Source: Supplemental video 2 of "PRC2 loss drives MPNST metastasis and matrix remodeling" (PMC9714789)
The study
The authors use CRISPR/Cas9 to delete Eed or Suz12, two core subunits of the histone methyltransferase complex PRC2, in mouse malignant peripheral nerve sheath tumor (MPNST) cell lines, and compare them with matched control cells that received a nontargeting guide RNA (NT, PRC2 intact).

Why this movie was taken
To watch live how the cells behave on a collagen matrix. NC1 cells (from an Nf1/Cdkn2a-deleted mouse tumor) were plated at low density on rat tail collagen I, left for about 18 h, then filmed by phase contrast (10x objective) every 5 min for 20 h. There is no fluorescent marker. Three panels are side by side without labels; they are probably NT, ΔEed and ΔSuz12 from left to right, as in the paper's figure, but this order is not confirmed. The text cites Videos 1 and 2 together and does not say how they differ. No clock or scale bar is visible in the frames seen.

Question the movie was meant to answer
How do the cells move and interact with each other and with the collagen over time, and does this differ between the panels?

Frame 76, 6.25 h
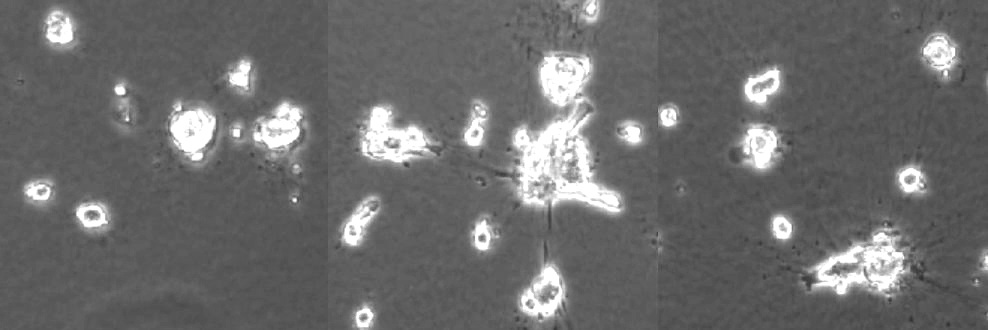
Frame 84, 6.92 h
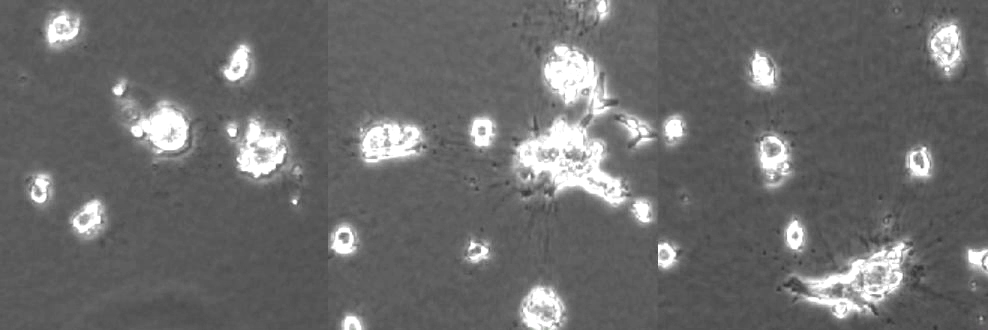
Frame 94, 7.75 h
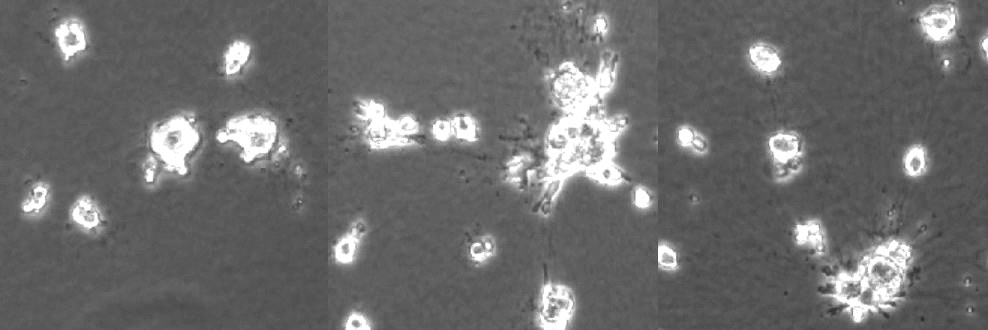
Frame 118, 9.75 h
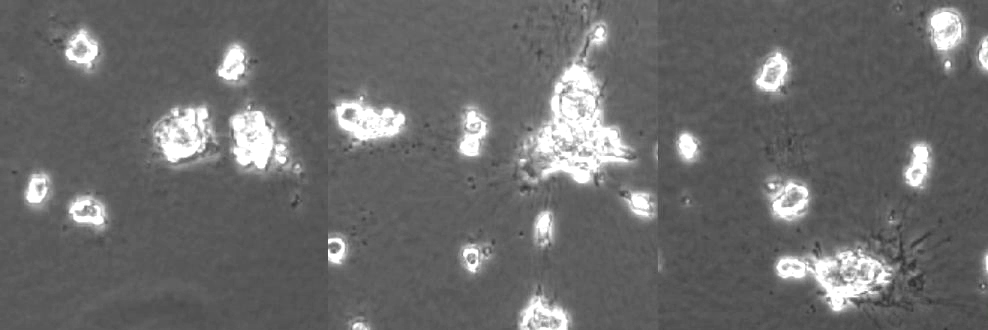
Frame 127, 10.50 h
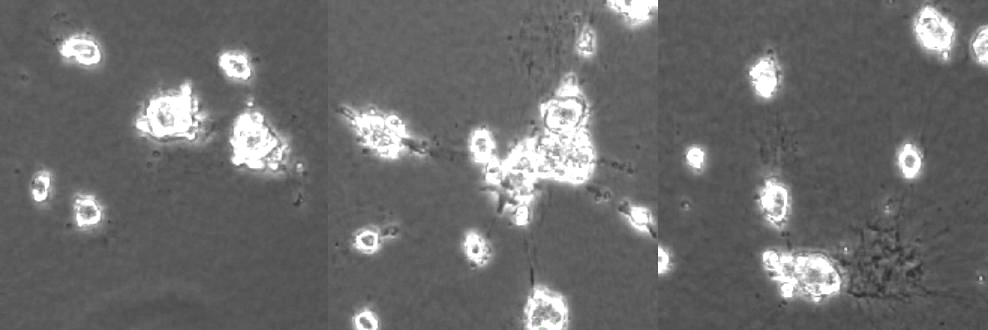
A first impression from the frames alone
New contact on one side is repeatedly followed within minutes by release on the opposite side. Seen: the arm cell re-engages the aggregate by 5.50 h and its far end lets go by 5.67 h. The main mass meets a cell by about 10.25 h and its opposite edge retracts by 10.50 h. It regains contact with the side cluster by 12.75 h and its middle parts by 12.83 h. Inference: gaining a partner may raise tension or signal contraction, so that the weakest remaining link fails. This would be a simple rule converting recruitment into directed movement. The cases were picked by eye and chance is not excluded.

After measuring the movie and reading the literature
Far-side release after contact: no general rule
Three hand-picked moments suggested that tumour cell clusters let go on the far side after touching a neighbour, but in two of the three the letting-go started before or with the contact, and wider counts show no general rule, only an unresolved excess in one of three panels.

When a migrating cluster gains a neighbour, does it let go on the far side? The tests this claim needs are the order of events, a count against controls, an independent replicate and force measurement. The order fails in two of three named cases, the count depends on the control, and the last two cannot be run here.

In the right panel an elongated cell creeping toward an aggregate at about 3 px per frame speeds up to 8-14 once bridged, and its own dark tail shortens by about 5.8-6.0 h. This is a newcomer drawn in, not an aggregate releasing its far side. In the middle panel at 10 h, the left edge had advanced for nearly an hour, and the right edge started back at frames 121-122, before or with first contact. At the tear, the bridge fell from 68 to 41 px two frames before the left contact re-formed; an earlier contact there had caused no thinning.

Supplemental Video 1 holds these crops in wider fields. Opposite-side splits followed 7% of 376 new merges within 30 min. That is 2.0 times the later rate, and 24 of 29 merge-split pairs lie in the middle field. Matching unmerged objects for area and elongation removes the pooled excess (29 vs 29.5; middle 1.46, 0.91-2.07). Matching for area alone does not (pooled 1.78, 1.00-2.61; middle 2.44, 1.34-3.75). Elongation matching may overcorrect, since elongated objects can be ones about to split. Mean far-edge speed did not change after contact (0.006 +- 0.045 px per frame, n=353), but sudden inward jumps were commoner after contact in the middle field (31 vs 16, p=0.04 uncorrected). The right field shows nothing (0.65-1.0); the left has two events. By eye some middle-field events are real separations and some are halo changes.

So there is no general rule. Shared cause is the likeliest reading: persistent motion brings the front into contact and peels the rear. That is inferred. A rear response in a tenth of contacts would have been missed.

Figure 2C shows these fields, and the text reports merging and possible tension on collagen; Supplemental Figures 2-3 add cluster sizes and track speeds, not release timing. The nearest paper opened, on tumour aggregates in Matrigel, describes contact followed by contraction and pulling together. What is left is an unresolved excess in one ΔEed field, needing blind scoring in replicates.

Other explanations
1. Claimed rule (contact raises tension, weakest opposite link fails). For: case A order; 24 of 29 merge-split pairs in the middle panel, excess under three of four comparisons there. Against: order fails in 2 of 3 cases; right panel 0.65-1.0; left panel has only 2 events; mean far-edge speed unchanged. About 5% as a general rule; about 15-20% as an effect limited to the middle field.
2. Pulling-in of a docked newcomer. For: case A (3 to 8-14 px/frame); pooled newcomer far edge 0.22 to 0.50 px/frame. Against as general: falls to a change of 0.09 +- 0.07 when objects that split again are removed. About 60% for case A only.
3. Reverse causation: release permits lengthening that makes the contact. For: C. Not separable from shared motion in one event; about 25% for C.
4. Aggregate geometry, activity bursts and segmentation halos. For: elongation matching. An unblinded look at 21 middle-panel event rows shows clear bodily separation in some (9 to 11, 62 to 67, 71 to 76, 85 to 90) but little more than halo changes in others (4 to 6, 96 to 98, 108 to 109, 197 to 200). Against an activity burst: opposite-side merges are not raised (10 vs 10.0). Likely contributes.
5. Imaging artefact. Against: Video 1 shifts average about 0.1 px and never exceed 1 px. Under 2%.

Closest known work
PMC4366230 (nearest; opened at relevant passages): touching cells between tumour aggregates form a cable that contracts and pulls the smaller aggregate to the larger. Same: contact then pulling-in, as in case A. Differs: 3D Matrigel, hours to days, no test of far-side release.
PMC6863396 (opened at relevant passages): fast rear retraction in matrix through RhoA and caveolae. Same: rear release as part of migration. Differs: single cells, no contact trigger.
PMC5988567 (opened at relevant passages): collision removes matrix adhesions near the contact and builds tension across it before cells separate. Differs: adhesion is lost on the contact side.
PMC5338862 and PMC4398973 (abstracts only): melanoma coalescence; intercellular forces in contact inhibition.
Left as new: only the unresolved middle-panel excess of far-side splits after merging.

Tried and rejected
First segmentation returned nothing, rewritten. Raw merge-split counts: 53 opposite splits after vs 27 before merges, still about two-fold after flicker removal. The first edge trace suggested a rise after contact (0.02 to 0.21 px/frame; middle 0.363 +- 0.128); it used a percentile edge, no clipping and kept flicker, and the corrected trace gave no change. My first matched control was too reassuring on its own: area-only matching leaves a middle-panel excess, so I no longer call the pattern unreal. Positive controls: the detector found the case A merge (65), a case B merge (123), and case C loss (150), re-merge (153) and tear (155); seeded rear retraction gives z 0.9, 2.5, 5.2 at 10, 25, 50% of contacts. Limits: thin dark tails are invisible to the split test, and the flicker filter drops the case C re-contact. Not runnable here: blind scoring, independent replicate fields, traction or myosin inhibition.

